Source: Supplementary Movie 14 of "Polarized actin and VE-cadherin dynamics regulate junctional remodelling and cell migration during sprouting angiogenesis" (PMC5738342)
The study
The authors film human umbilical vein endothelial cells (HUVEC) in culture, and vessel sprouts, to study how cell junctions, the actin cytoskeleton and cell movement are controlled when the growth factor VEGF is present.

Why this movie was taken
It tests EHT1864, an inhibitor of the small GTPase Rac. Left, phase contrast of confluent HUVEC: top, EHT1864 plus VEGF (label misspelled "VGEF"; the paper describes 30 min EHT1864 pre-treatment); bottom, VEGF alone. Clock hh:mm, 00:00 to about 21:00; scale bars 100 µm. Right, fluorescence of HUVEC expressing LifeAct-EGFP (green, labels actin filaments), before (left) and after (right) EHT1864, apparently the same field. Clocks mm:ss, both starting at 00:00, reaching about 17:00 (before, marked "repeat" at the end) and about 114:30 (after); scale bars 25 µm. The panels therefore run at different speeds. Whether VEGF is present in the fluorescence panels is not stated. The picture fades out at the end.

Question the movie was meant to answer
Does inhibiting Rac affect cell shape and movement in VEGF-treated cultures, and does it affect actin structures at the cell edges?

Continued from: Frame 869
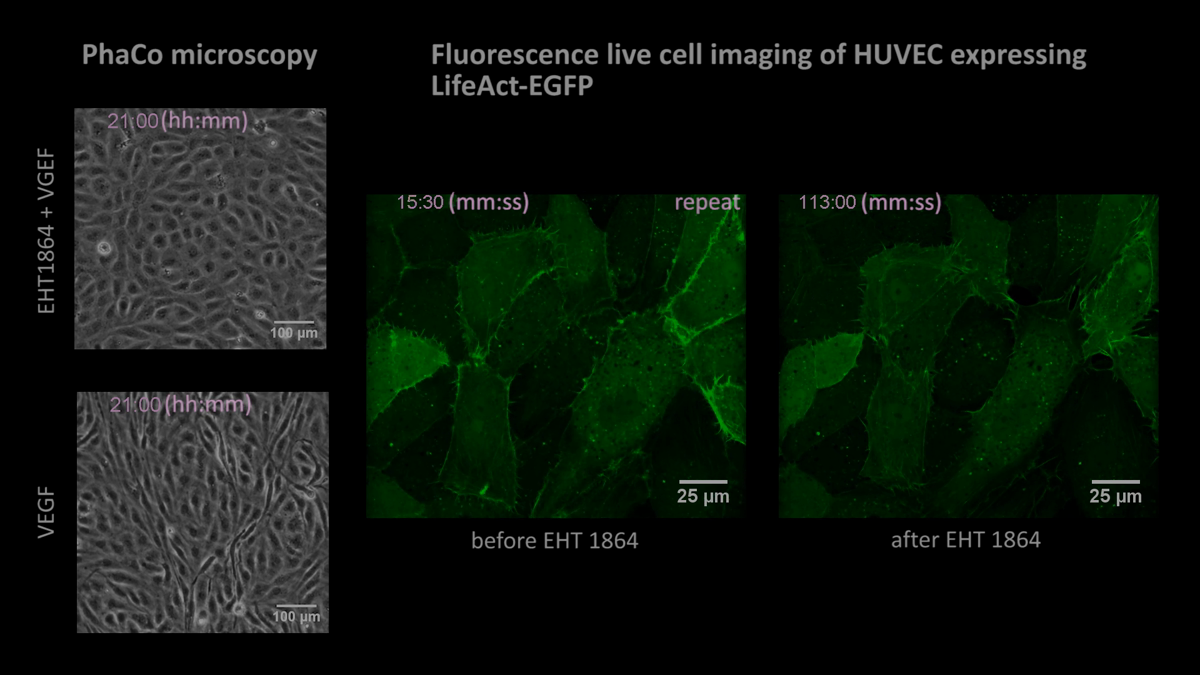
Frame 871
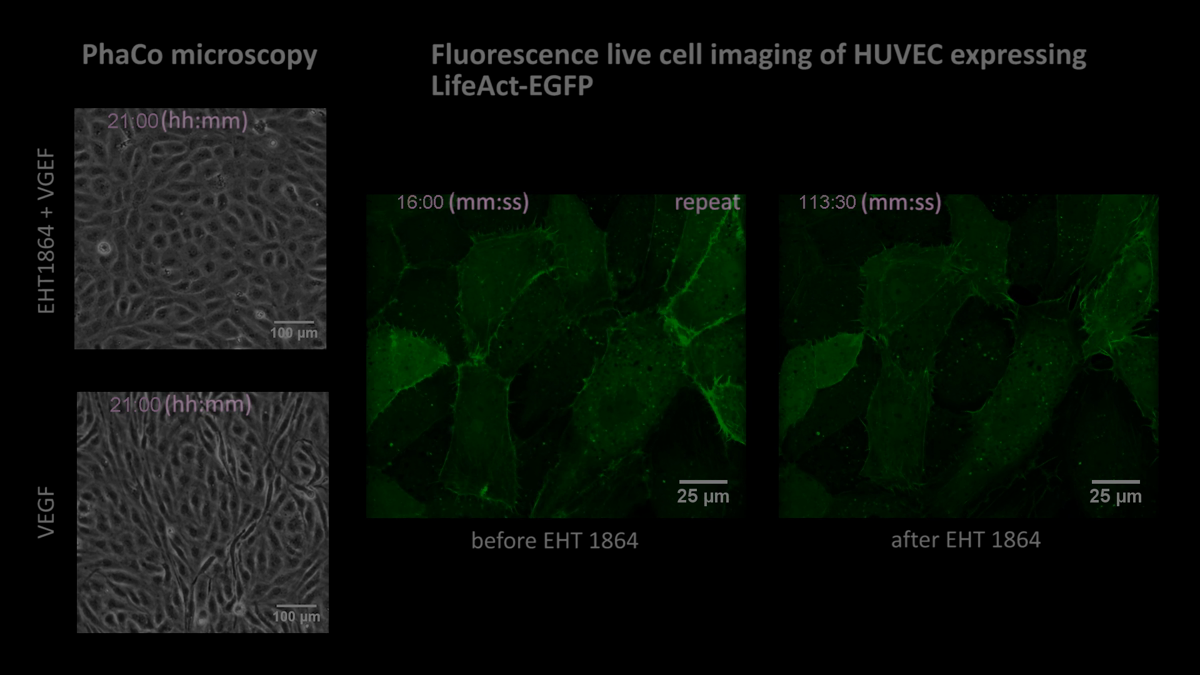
HUVEC show no clear change from 113:00 to 113:30 after EHT1864: the openings at the large central cell's upper end and right-hand junction remain, and short actin spikes still fringe the upper cell's top right contact. The lower LifeAct-EGFP signal is only the fade-out, and the phase-contrast sheets are stopped, so neither bears on the drug's action.

The two assays can be linked only by inference. Weaker Rac-driven coverage of contacts, acting over minutes, could over many hours keep neighbours from sliding past one another and lengthening into the cords seen with VEGF alone. However, the phase-contrast sheet given EHT1864 formed no widespread gaps, and whether VEGF was present in the actin recordings is not stated. The small openings are therefore probably a local sign of altered junction renewal rather than the direct cause of the missing cords.

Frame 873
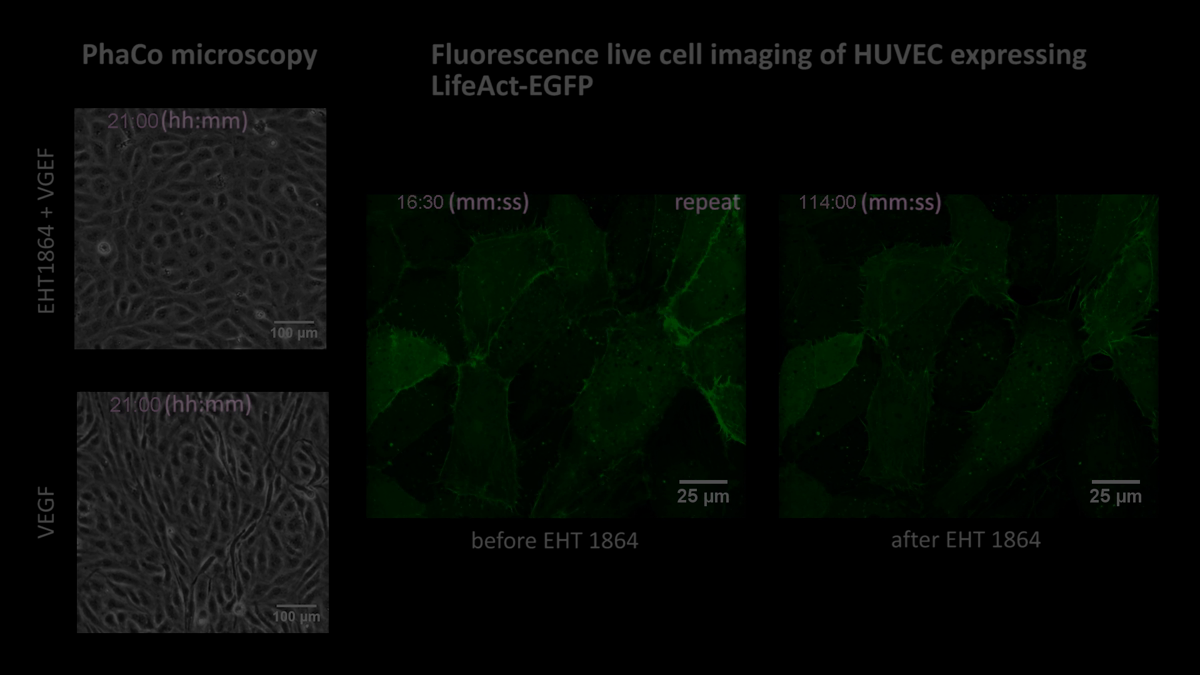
HUVEC show no clear change from 113:30 to 114:00 after EHT1864. The openings at the large central cell's upper end and right-hand junction remain, and short actin spikes still fringe the upper cell's top right contact. LifeAct-EGFP looks weaker only because the picture is fading, and the phase-contrast sheets stay stopped at 21:00.

The replay before EHT1864, at 16:30, still shows actin-rich contact where the right-hand hole later lies, so neighbours covered that site before the drug. The first dark spaces, above the central cell, opened within about two and a half minutes of EHT1864, as the junctional actin clumps faded, and the post-drug recording began from almost the same cell state as the untreated one ended. Long filming is therefore a poor explanation for their opening, though it could still contribute to their persistence and to the later right-hand hole. Loss of Rac-driven junctional protrusion remains the likelier cause, but this single field cannot prove it.

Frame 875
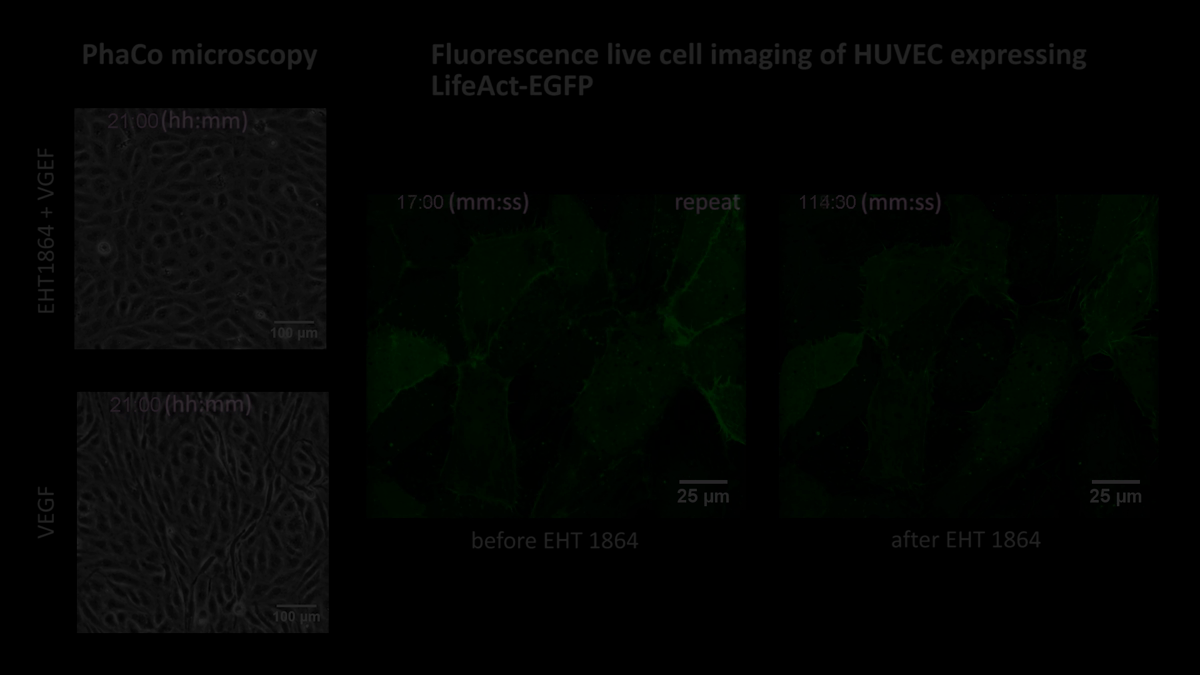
HUVEC show no clear change in the last 30 seconds, from 114:00 to 114:30 after EHT1864. The upper and central cells keep short actin spikes at their edges, and the openings beside the large central cell have not visibly resealed. LifeAct-EGFP is nearly lost only because the picture is fading out.

Taken together, the movie supports a role for Rac in both assays. Under VEGF alone, cells lengthened and joined into cords over 21 hours, while the Rac-inhibited sheet stayed mostly cobblestone-like but closed. At the actin level, broad, short-lived junctional patches became scarce after the drug, while spikes survived and small gaps lasted. Rac probably supplies the branched-actin protrusions that let neighbours overlap and slide while staying joined; filopodia and existing adhesion need it less. EHT1864 could also act on other targets, and the movie shows no independent way of blocking Rac to exclude this.

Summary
HUVEC form a sheet held together by VE-cadherin junctions anchored to actin. In other work, small Arp2/3-driven protrusions let neighbours overlap and renew contact (PMC7815704), and blocking Rac1 reduces such local lamellipodia and weakens the barrier (PMC4320108). With VEGF alone, the mixed sheet at 00:00 formed shifting, aligned groups by 02:00. Slender cells joined end to end from about 11:45 and made winding cords that lasted to 21:00, beside patches of shorter cells. With EHT1864 plus VEGF, borders kept moving, but the sheet stayed mostly cobblestone-like and closed, and for most of the run it moved less than half as fast.

Before EHT1864, LifeAct-EGFP showed broad actin patches and spikes forming and fading within minutes over 32 minutes, and a dark patch at one contact was covered again by 14:00. After EHT1864, the patches faded within about three minutes and gaps opened at cell meeting points from about 02:00–02:30. The largest reached about 70 µm² by 08:00 and later widened; another at the right-hand junction grew from about 37:00 and was then partly covered. Spikes persisted, and some edges crept forward behind them. Rac loss probably weakens quick junctional coverage, while filopodia-like actin and adhesion survive.

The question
The movie answers largely yes, with limits. For shape, the sheets are broadly similar at 00:00, although the VEGF culture already has more elongated cells, and by 21:00 only VEGF alone has cords. For movement, the inhibited sheet shifts about 1.5–2.5 µm per hour through mid-run, against roughly 4–6 µm per hour with VEGF alone; late in the run the difference narrows. These are sheet-wide averages, not tracks of single cells.

For actin, the loss of patches and the first gaps follow the drug within minutes, from a cell state nearly identical to the end of the untreated recording. This supports loss of Rac-driven junctional protrusion, but it is one field filmed sequentially, with irregular patchy actin remaining. No vehicle, washout, untreated or independent Rac control is shown here, and VEGF is unspecified in the actin panels.

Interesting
First, cords form beside shorter cells under the same VEGF. Cells may differ in VEGF response or junction strength, or the early aligned patches may seed cords. The pattern is clear; the cause is a guess. Track cells with VEGFR2 and Notch reporters from sparse and dense starts.

Second, after EHT1864 the upper cell slowly extends a thin, spike-fringed rim while neighbouring margins withdraw. Rac-deficient fibroblasts spread by filopodia followed by veils of cytoplasm (PMC3817791), and this may be the same fallback. The rim is clear; its mechanism is a guess. Image Arp2/3 and formins at the rim, then inhibit each.

Third, in the inhibited phase-contrast sheet, movement rises from about 1.5 to nearly 3 µm per hour late in the run, and after EHT1864 the tapered lower central cell is broad again by 112:00. The drug may fade, or cells may use Rac-independent actin. I am fairly sure of both changes, not their cause. Combine a Rac activity sensor with LifeAct and renew the drug midway.

